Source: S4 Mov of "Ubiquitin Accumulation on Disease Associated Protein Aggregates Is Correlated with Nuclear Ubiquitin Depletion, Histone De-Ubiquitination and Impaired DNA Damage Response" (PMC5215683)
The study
The authors use cultured cells to ask how protein aggregates, such as those formed by a polyglutamine huntingtin fragment, relate to the cell's ubiquitin, to ubiquitin on histones and to the response to DNA damage. Ubiquitin is a small protein that cells attach to other proteins and remove again.

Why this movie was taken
It is a drug experiment without any aggregating protein, used to see how ubiquitin behaves when its balance in the cell is disturbed. Living cells stably expressing ubiquitin with a YFP tag (YFP-Ubi, shown in green) were treated at time 0 with MG132, which inhibits the proteasome, the cell's protein-degrading machine. The YFP signal reports both free ubiquitin and ubiquitin attached to other proteins. Single panel, one colour; one image every 5 min, with a printed clock running from 0 to 85 min. No scale bar is visible and no scale is given. The caption does not name the cell line; the paper describes a U2OS (human osteosarcoma) YFP-Ubi line but also uses mouse NIH3T3 cells with the same marker. No untreated control is shown in this movie.

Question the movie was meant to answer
Does the amount or distribution of YFP-ubiquitin within the cells change after the proteasome inhibitor is added, and if so, where and when?

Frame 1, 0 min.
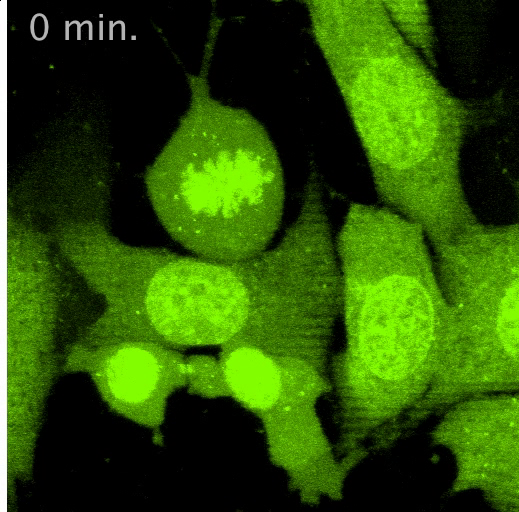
These cells share out a limited supply of ubiquitin among a free pool, polyubiquitin chains on proteins bound for the proteasome, and single ubiquitins on stable targets, notably histones H2A and H2B. Ligases attach it and deubiquitinases remove it, so the pools constantly exchange, and proteasomal degradation normally returns ubiquitin for reuse. MG132 should trap ubiquitin on undegraded proteins. The test is whether other pools, such as chromatin, give theirs up.

At the moment of drug addition, YFP-ubiquitin is already concentrated in nuclei. Interphase nuclei outshine their cytoplasm with a mottled texture, probably chromatin-bound ubiquitin with paler gaps that may be nucleoli, although YFP alone cannot separate free from conjugated ubiquitin. One cell is in mitosis, probably prometaphase or metaphase, and its condensed chromosomes carry strong signal against a dimmer cytoplasm. That is notable, because in other work ubiquitinated H2A falls sharply by metaphase. Below it, two small cells joined by a narrow bridge, with a bright spot that is probably the midbody, look like daughters finishing cytokinesis; their compact nuclei are so bright that the display saturates, which could hide small early changes. Scattered cytoplasmic puncta are present before the drug can have acted, so they are part of the baseline.

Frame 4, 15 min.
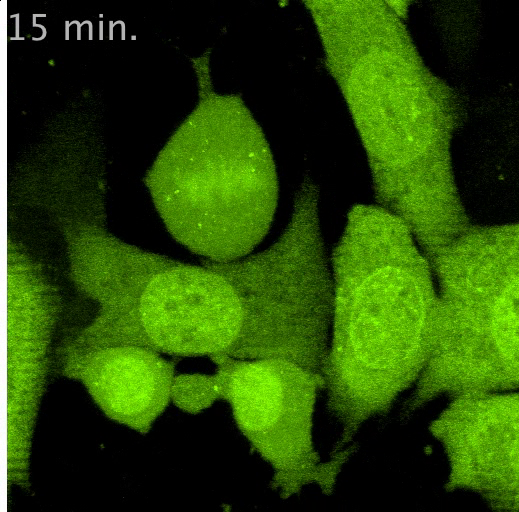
Chromatin is giving up its ubiquitin within 15 minutes of proteasome inhibition. YFP-ubiquitin on the mitotic chromosomes starts near display saturation, drops clearly by 10 min and is now a faint band only about a third above the cytoplasm. The daughters' nuclei fall out of saturation, and the upper, neighbouring and central interphase nuclei each lose nearly a fifth of their signal but still stand out. Their cytoplasm loses less and that of the mitotic cell rises by about 3%, so uniform bleaching cannot explain the shift.

Probably deubiquitinases keep stripping histones H2A and H2B at their usual rate while the shrinking free pool limits re-attachment; in other cells proteasome inhibition moved ubiquitin from nucleus to cytosol as histones were deubiquitinated (PMC1613237). Normal mitosis is a poor explanation: in the study's untreated YFP-ubiquitin cells, metaphase chromosomes stay nearly twice as bright as cytoplasm for 20 min and remain bright into anaphase. That comparison is with another recording, so the link to MG132 is strong but indirect. No chromosome separation is visible. Between the daughters sits a rounded lobe, which broadly joined one of them at 5 min.

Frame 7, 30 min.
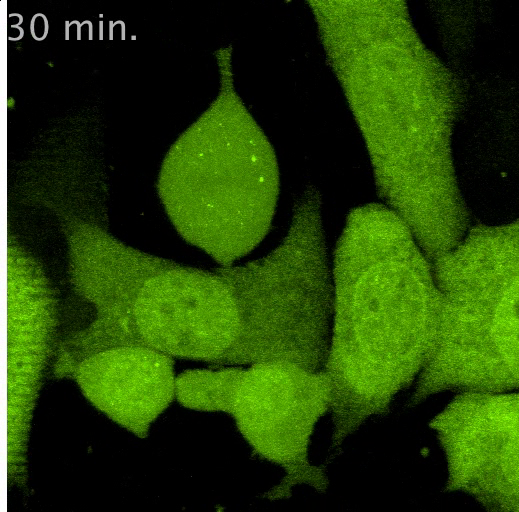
The chromatin pool of ubiquitin keeps draining, about as fast as in the first 15 minutes. On the mitotic chromosomes, YFP-ubiquitin matches the cytoplasm at 25 min, and by 30 min the plate region is slightly paler than its surroundings, as expected if compact chromatin carrying little ubiquitin excludes the rest. Interphase nuclei lag behind. The upper and neighbouring nuclei are now close to their cytoplasm, while the daughters' nuclei remain roughly a fifth to a third brighter than theirs. The central nucleus is still about one and a half times its surroundings but loses its mottling, leaving a smoother signal around its nucleolus-like gaps. That residue may be free ubiquitin or ubiquitin on undegraded nuclear proteins.

The steady fall shows no sign yet that the interphase supply of removable ubiquitin is exhausted. Puncta in the mitotic cell show no lasting rise, so the trapped ubiquitin is probably spread diffusely.

MG132 should block anaphase by sparing securin and cyclin B, and the chromosomes are now visible only as that faint pale zone, without separation. The lobe between the daughters again broadly joins one of them.

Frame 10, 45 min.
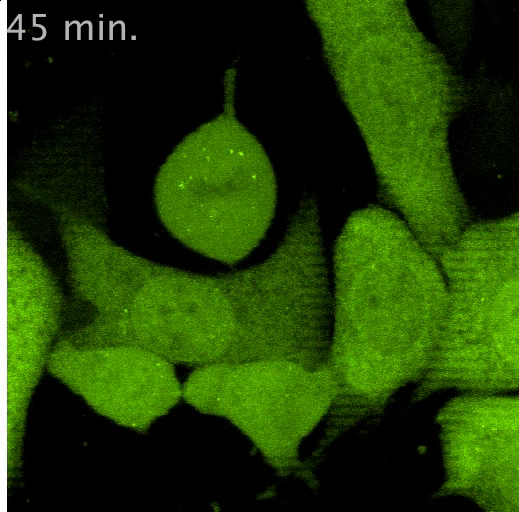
The mitotic chromosomes have gone from ubiquitin-rich to ubiquitin-poor relative to their surroundings. The faint pale zone of 30 min deepens into a distinct dark band at about 0.84 of the cytoplasm, while the cytoplasm itself dims slightly rather than rising. Compact chromatin stripped of conjugated ubiquitin probably now excludes the diffuse YFP-ubiquitin. In the study's untreated cells, a tagged ubiquitin that cannot be conjugated is excluded from metaphase chromosomes to a similar degree, about 0.8. The chromosomes show up in negative as a single plate, with no separation after 45 min, which fits a metaphase hold under MG132 but does not prove one. The cell also rounds up.

The upper and neighbouring interphase nuclei have lost their surplus and just match their cytoplasm. The central nucleus still exceeds its own by about a quarter, so its pool drains later rather than being protected, perhaps through slower histone deubiquitination or a larger reserve. The daughters' nuclei have largely merged with their cytoplasm. Both daughters elongate and spread while still touching at a narrow neck, so proteasome inhibition has not yet stopped their shape changes. Puncta remain few.

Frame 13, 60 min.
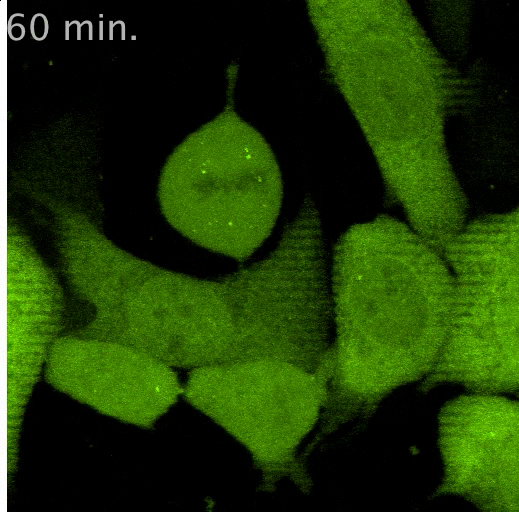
Interphase nuclei now fall below their own cytoplasm in ubiquitin, so the shift goes beyond evening out. In the cell beside the central one, the nucleus becomes paler than its surroundings from about 50 min and is clearly outlined by 60 min; the upper cell's nucleus reverses at least as strongly, to about 0.84 of nearby cytoplasm, while that cytoplasm holds its signal. The central nucleus keeps fading but remains nearly a fifth above its cytoplasm. Bleaching alone should not reverse this ratio. Probably ubiquitin released from histones passes through nuclear pores and is captured on undegraded cytoplasmic proteins, forming conjugates too large to return easily; in other work free tagged ubiquitin crosses the pores but large conjugates do not (PMC1613237). That would drain the nucleus's free ubiquitin too, though YFP cannot show which form remains.

The mitotic chromosomes persist as one ubiquitin-poor plate, without visible separation, which strengthens the case for a metaphase hold. This supports real exclusion from chromatin over a brief focus shift. The daughters broaden but still meet at a narrow neck. A few mobile puncta, mostly in the mitotic cell, do not build into aggregates.

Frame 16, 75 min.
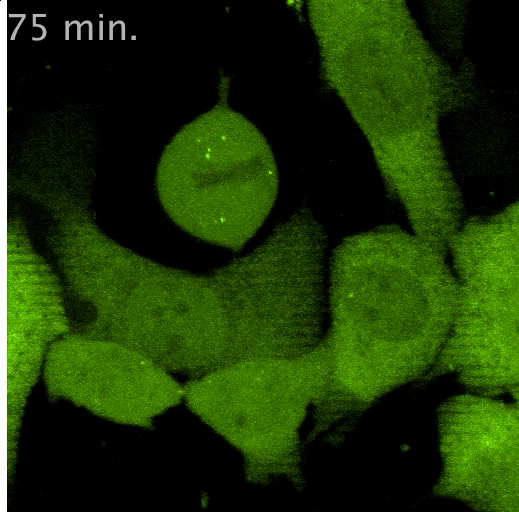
The redistribution of ubiquitin slows in most nuclei. The central nucleus, last to drain, fades further toward its cytoplasm, with its nucleolus-like gaps still visible, and the neighbouring nucleus becomes only slightly paler. The upper nucleus still changes clearly, from about 0.84 to 0.72 of nearby cytoplasm that stays constant. Probably most accessible histone ubiquitin is already gone, so little remains to move while conjugates stay trapped elsewhere.

The mitotic chromosomes exclude YFP-ubiquitin more strongly, at about three quarters of the cytoplasmic level. The plate becomes a more even bar of unchanged width and turns by ten to twenty degrees between 60 and 65 min, then keeps a tilt. This suggests the spindle can still turn the plate, though a shift in the imaged plane could contribute. There is no separation after 75 minutes, whereas an untreated YFP-ubiquitin cell in the same study goes from a metaphase plate to anaphase within 25 min, so a block to securin and cyclin B destruction becomes likelier.

One daughter extends a broad lobe toward its neighbour, and a dark spot, possibly a nucleolus, appears in its cell body. The daughters still touch at a narrow neck, so final separation remains unproven. The few puncta move without increasing in number.

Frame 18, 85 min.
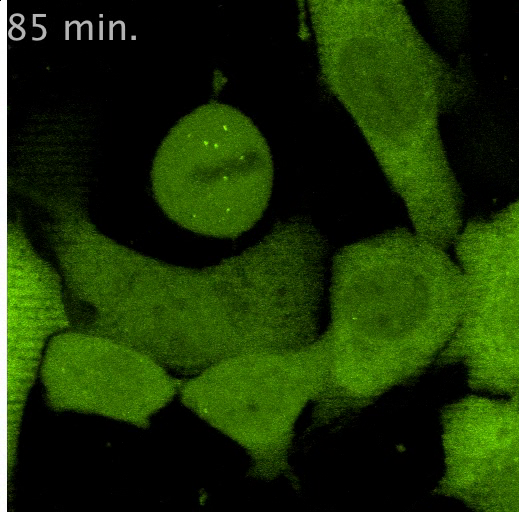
The ubiquitin shift has nearly levelled off. The central nucleus, the last to hold a surplus, almost blends into its cytoplasm, marked mainly by faint nucleolus-like gaps. The upper and neighbouring nuclei stay paler than their cytoplasm with little further change, and the nuclear region of one daughter now also looks slightly paler than its edges. The nuclei that can be followed lose their surplus at different rates, probably reflecting different reserves of free ubiquitin or rates of histone deubiquitination.

The chromosomes remain one ubiquitin-poor plate without separating, as expected if securin and cyclin B are spared. The mitotic cell rounds further as its lower point withdraws, so its cortex is still active. Its puncta change position on both sides of the plate without multiplying, so they do not account for the lost chromatin signal. They may be vesicles. The daughters still meet at a thin, dim neck, leaving abscission unresolved.

Over 85 minutes, YFP-ubiquitin leaves mitotic chromosomes fastest, then interphase nuclei, while the cytoplasm keeps a larger share even as overall signal falls. This supports competition for limited ubiquitin. The study's untreated cells keep ubiquitin-rich chromosomes and nuclei, which points to MG132, but showing histone loss needs a direct assay.

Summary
Cells share a limited supply of ubiquitin among a free pool, chains on proteins bound for the proteasome, and stable targets such as histones. At 0 min, YFP-ubiquitin is concentrated in interphase nuclei, on the chromosomes of a mitotic cell, and most strongly in the nuclei of two apparent daughter cells. After MG132, the mitotic chromosomes lose it fastest: they drop clearly by 10 min, match their cytoplasm at 25 min and are paler by 30 min, becoming a distinct ubiquitin-poor plate by 45 min. The upper and neighbouring interphase nuclei match their cytoplasm at about 45 min and are paler than it by 60 min, while the central nucleus only approaches its cytoplasm by 75–85 min. Probably ubiquitin becomes trapped on undegraded proteins while deubiquitinases keep stripping histones, so the free pool can no longer replace what they remove, as found in other cells (PMC1613237). The mitotic cell rounds up without visible anaphase through 85 min, and the daughters still touch at a thin neck.

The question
Yes, the distribution changes: YFP-ubiquitin shifts from chromatin and nuclei toward the cytoplasm. The change starts by 5 min, runs at a steady pace in nuclei for the first 30 min, and has nearly levelled off by 75–85 min. The 0 and 30 min frames show the loss, and the 45, 75 and 85 min frames show the reversal, which uniform bleaching would not produce. Total amount cannot be judged, because some nuclei saturate at first and overall signal falls by about 40%, partly perhaps through bleaching or focus; no general cytoplasmic build-up is clear. This movie has no untreated control, but the study's untreated YFP-ubiquitin cells keep bright chromosomes through metaphase and anaphase, and their daughters' nuclei stay brighter than cytoplasm for the rest of that movie. MG132 is therefore the likely cause, although YFP cannot distinguish free from conjugated ubiquitin or identify histones.

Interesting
1. The mitotic chromosomes start ubiquitin-rich, although ubiquitinated H2A is reported absent from condensed chromosomes (PMC2373781). Untreated cells with the same marker show this through metaphase and anaphase, while a ubiquitin that cannot be conjugated is excluded. So the signal probably reflects conjugates, on H2B, other chromosomal proteins or H2A modified by the extra tagged ubiquitin. The signal is certain, its carrier is not. Stain untreated, staged mitotic cells for ubiquitinated H2A and H2B.

2. The chromosomes hold a single plate for the whole movie after losing most of their ubiquitin, so keeping them aligned may not need that pool. I am moderately sure, since the fading marker and a change in viewing angle limit what shape can show. In HeLa cells under a proteasome inhibitor, chromosomes also align normally and then stay without anaphase (PMC3149067). Image labelled chromosomes and tubulin in 3D with MG132, and add a cyclin B reporter to test whether this is a true metaphase arrest.

3. Nuclei drain at different rates, with the central one slowest. Cell-cycle stage, ubiquitin reserve or deubiquitinase activity could differ. The difference is clear, but few cells are visible. Track many cells with a cell-cycle reporter, measure nuclear-to-cytoplasmic ratios, and use photobleaching to compare mobile and bound ubiquitin.

